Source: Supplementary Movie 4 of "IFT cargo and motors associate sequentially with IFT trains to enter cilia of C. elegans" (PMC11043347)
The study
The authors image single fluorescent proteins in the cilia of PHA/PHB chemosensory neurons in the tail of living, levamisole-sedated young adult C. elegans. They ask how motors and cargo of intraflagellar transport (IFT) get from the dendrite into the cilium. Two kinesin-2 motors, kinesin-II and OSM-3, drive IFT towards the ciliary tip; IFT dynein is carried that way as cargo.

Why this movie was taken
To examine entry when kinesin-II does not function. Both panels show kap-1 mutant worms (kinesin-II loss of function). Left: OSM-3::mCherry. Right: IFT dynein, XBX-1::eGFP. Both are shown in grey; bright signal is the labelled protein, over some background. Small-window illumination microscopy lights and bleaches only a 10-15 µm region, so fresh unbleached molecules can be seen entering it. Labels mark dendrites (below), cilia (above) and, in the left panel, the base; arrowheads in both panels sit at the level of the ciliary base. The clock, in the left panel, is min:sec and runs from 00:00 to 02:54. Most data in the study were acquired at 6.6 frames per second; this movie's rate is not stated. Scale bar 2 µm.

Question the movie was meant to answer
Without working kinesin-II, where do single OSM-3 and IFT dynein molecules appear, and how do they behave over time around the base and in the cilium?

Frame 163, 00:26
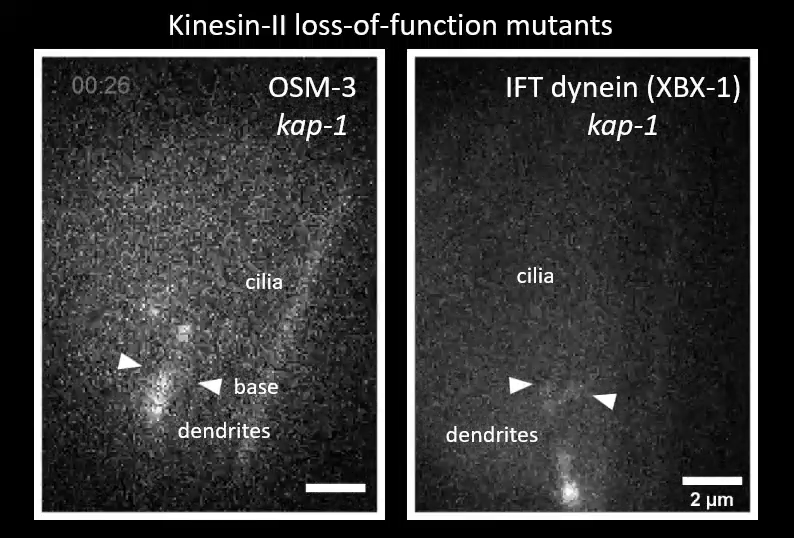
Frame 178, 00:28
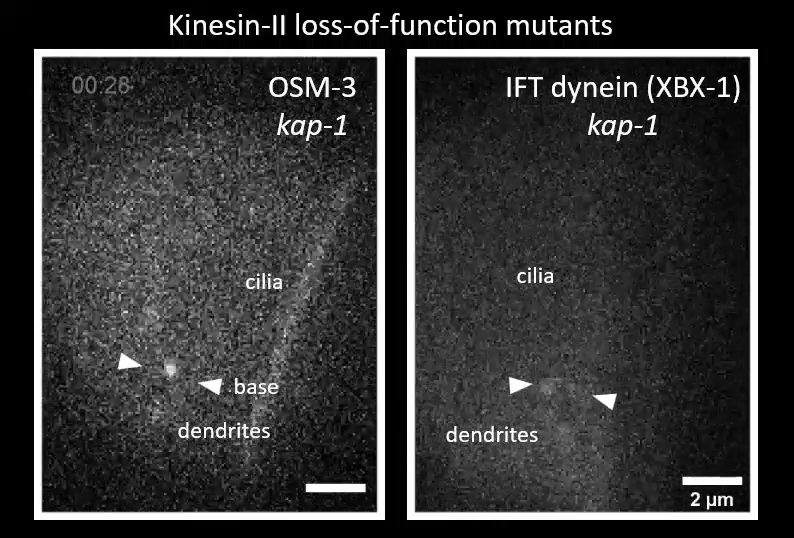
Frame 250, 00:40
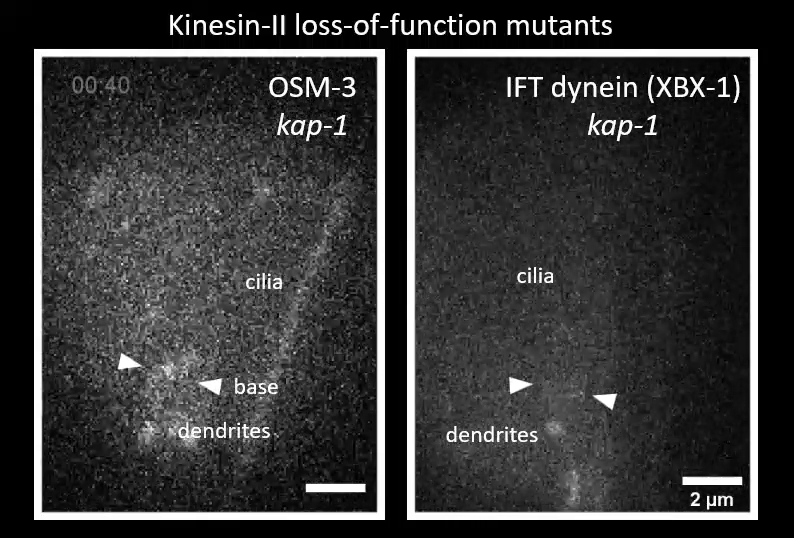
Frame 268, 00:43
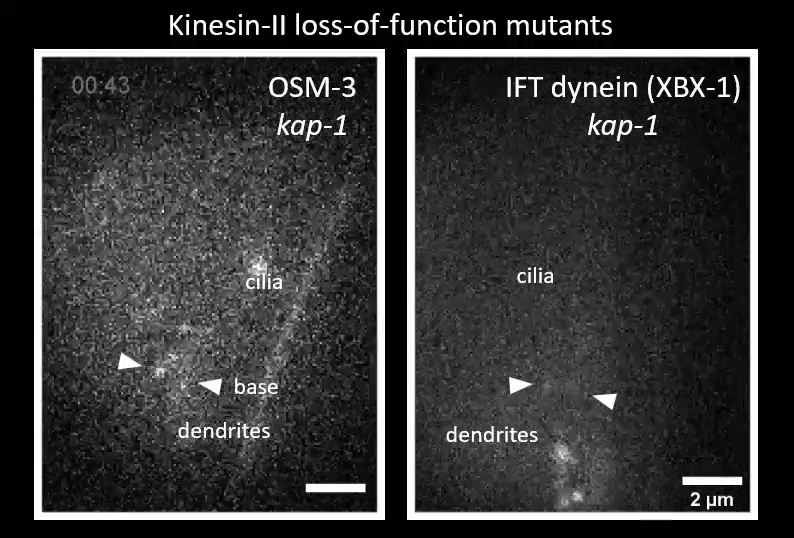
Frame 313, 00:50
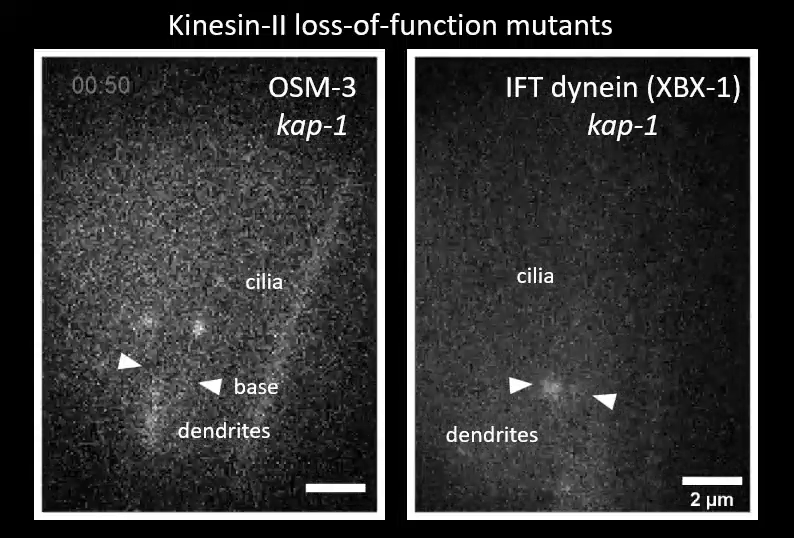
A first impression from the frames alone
Some dynein creeps through the entrance zone more slowly than most OSM-3. Seen: dynein creeps at under 0.1 µm/s from about 00:11, moves only about 0.2 µm in 5 s from 00:34, and about 0.6 µm in roughly 8 s from 01:35. Most measured OSM-3 crosses the same stretch at 0.2-0.3 µm/s. Inference: if dynein is OSM-3 cargo, the two should cross at the same speed. Dynein-bearing trains may therefore be a slower class: bulkier, carrying fewer active OSM-3 motors, or held back by incompletely silenced dynein. Against a simple rule, other dynein (01:05, 01:20) gets through faster, one OSM-3 moves only half a micrometre in 8 s, and the panels may show different worms.

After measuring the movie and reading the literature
Slow dynein entry, already plotted in the paper
In worms lacking one of two transport motors, dynein often creeps over the first half micrometre of the cilium, but several molecules of the remaining motor, OSM-3, are just as slow, and the source paper already plots both.

The decisive test, following dynein and OSM-3 on the same trains, cannot be run here: the two panels are different strains and therefore different worms. What follows compares separate populations, hand-selected, one worm each.

The dynein part of the observation is real. One molecule leaves the left base near 12 s, creeps at 0.08 µm/s between 0.2 and 0.5 µm, then accelerates to 1.2 µm/s. A second moves about 0.1 µm in 5 s. A third, dim one goes from 0.14 to 0.80 µm in 8 s. The second mostly sits still, and the start of the third may be another molecule.

The contrast with OSM-3 is weaker than described. OSM-3 also has a slow first half micrometre: 7 of 17 tracks are below 0.1 µm/s there, against 8 of 9 dynein, and medians are 0.107 and 0.076 µm/s (p=0.075; p=0.37 when only the first 0.4 µm is used). Between 0.4 and 0.7 µm the order reverses.

Some measurements favour a real difference. At the drawn origin OSM-3 is faster by 0.060 µm/s [0.012-0.118] in the 0.1-0.4 µm bin. That interval touches zero once one panel is moved 0.05 µm, and the difference vanishes at 0.15 µm, but it grows for shifts the other way, and a variance-based base estimate supports a shift of only 0.03-0.04 µm. Eleven of 21 OSM-3 tracks show slow then fast movement in one trace; only 1 of 12 dynein tracks does. Start positions give no sign that dynein was picked up nearer the base. So a shared acceleration curve is shown well for OSM-3 and inferred for dynein.

The other movies show slow entry too, but cannot test the comparison. Wild-type dynein is slower than OSM-3 only near the base, and OSM-3 alone creeps in mksr-1;kap-1 worms (Fig. 6f).

The paper contains the finding. It plots hundreds of kap-1 dynein and OSM-3 tracks with slow starts, calls their velocity distributions similar, and suggests dynein docks on trains moving slowly in the transition zone. Compared by eye, its pooled curves put dynein near 0.6 of OSM-3 speed below 0.7 µm, with only moving points used and a base picked by hand.

A separate class of slow dynein-bearing trains has no specific support: in wild type nearly all OSM-3 trains carry dynein. A modest difference in average speed remains possible. Its cause is untested; EJP213, which carries both labels in kap-1, could settle it.

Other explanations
1. Modest true slowing of dynein relative to the OSM-3 average in the first 0.4-0.7 µm, without a separate class of train (for example OSM-3 joins later, better-driven trains). For: 0.060 µm/s [0.012-0.118] at the drawn origin, and the pooled curves. Against: medians not significant, 0.4-0.7 µm reverses, one worm of each strain, text says similar. About 20%.

2. Base-origin or projection offset alone. For: base picked by hand on each cilium; pooled curves offset by only about 0.10-0.15 µm; D1, D2 and D5 all lie in the left dynein cilium, which dims past the base. Against: the variance-peak check gives only 0.03-0.04 µm; D1 reaches 1.23 µm/s in that cilium; right-cilium D9 is also slow (0.074). About 10% as sole cause, though it may contribute.

3. Separate slow class of dynein-bearing trains (bulky, few OSM-3, or braked by dynein). For: nothing specific; 8 of 9 dynein are slow. Against: in wild type nearly all OSM-3 trains carry dynein (Manders about 0.9), and 7 of 17 OSM-3 are equally slow. Co-labelling in kap-1 not tested. About 7%.

4. Successive molecules or docked, non-entering spots. For: intensity drops in D1, D5 and D6; D2 barely moves; 8 dynein are slow only. Against: D1 and D5 visibly advance. Explains some tracks, about 3% for the whole.

Noise or a wrong clock is unlikely: noise about 4 units, creeping spots about 20-100, and fast speeds of 1.23 µm/s in both panels.

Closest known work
Nearest: PMC11043347 (source; opened). Same data: slow dynein and slow OSM-3 entry in kap-1, plotted and called similar. Left over: the gap of about 0.6-fold between its two pooled curves, visible only by comparing graphs.

PMC5331336 (opened at keywords): dynein slows in the transition zone; wild-type OSM-3 trains nearly all carry dynein. No kap-1 entry comparison in the passages read.

PMC11970479 (opened at keywords): single BBSomes pause, enter and speed up beyond the transition zone. Same pattern, other cargo.

PMC5451262 (title and opening only): trains queue at the Chlamydomonas base. Prevo et al. 2015, cited by the source, not opened.

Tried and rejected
Automatic peak linking merged successive molecules; replaced by guided tracing. My first claim that both proteins follow one demonstrated curve was narrowed: only 1 of 12 dynein tracks shows both phases. My docking-position explanation was not supported by start positions in these tracks. I first quoted only the +0.15 µm origin shift; the full scan also shows that shifts the other way enlarge the difference. The 01:20 dynein (D8) is first traced near 0.5 µm, so it does not show a fast crossing from the base.

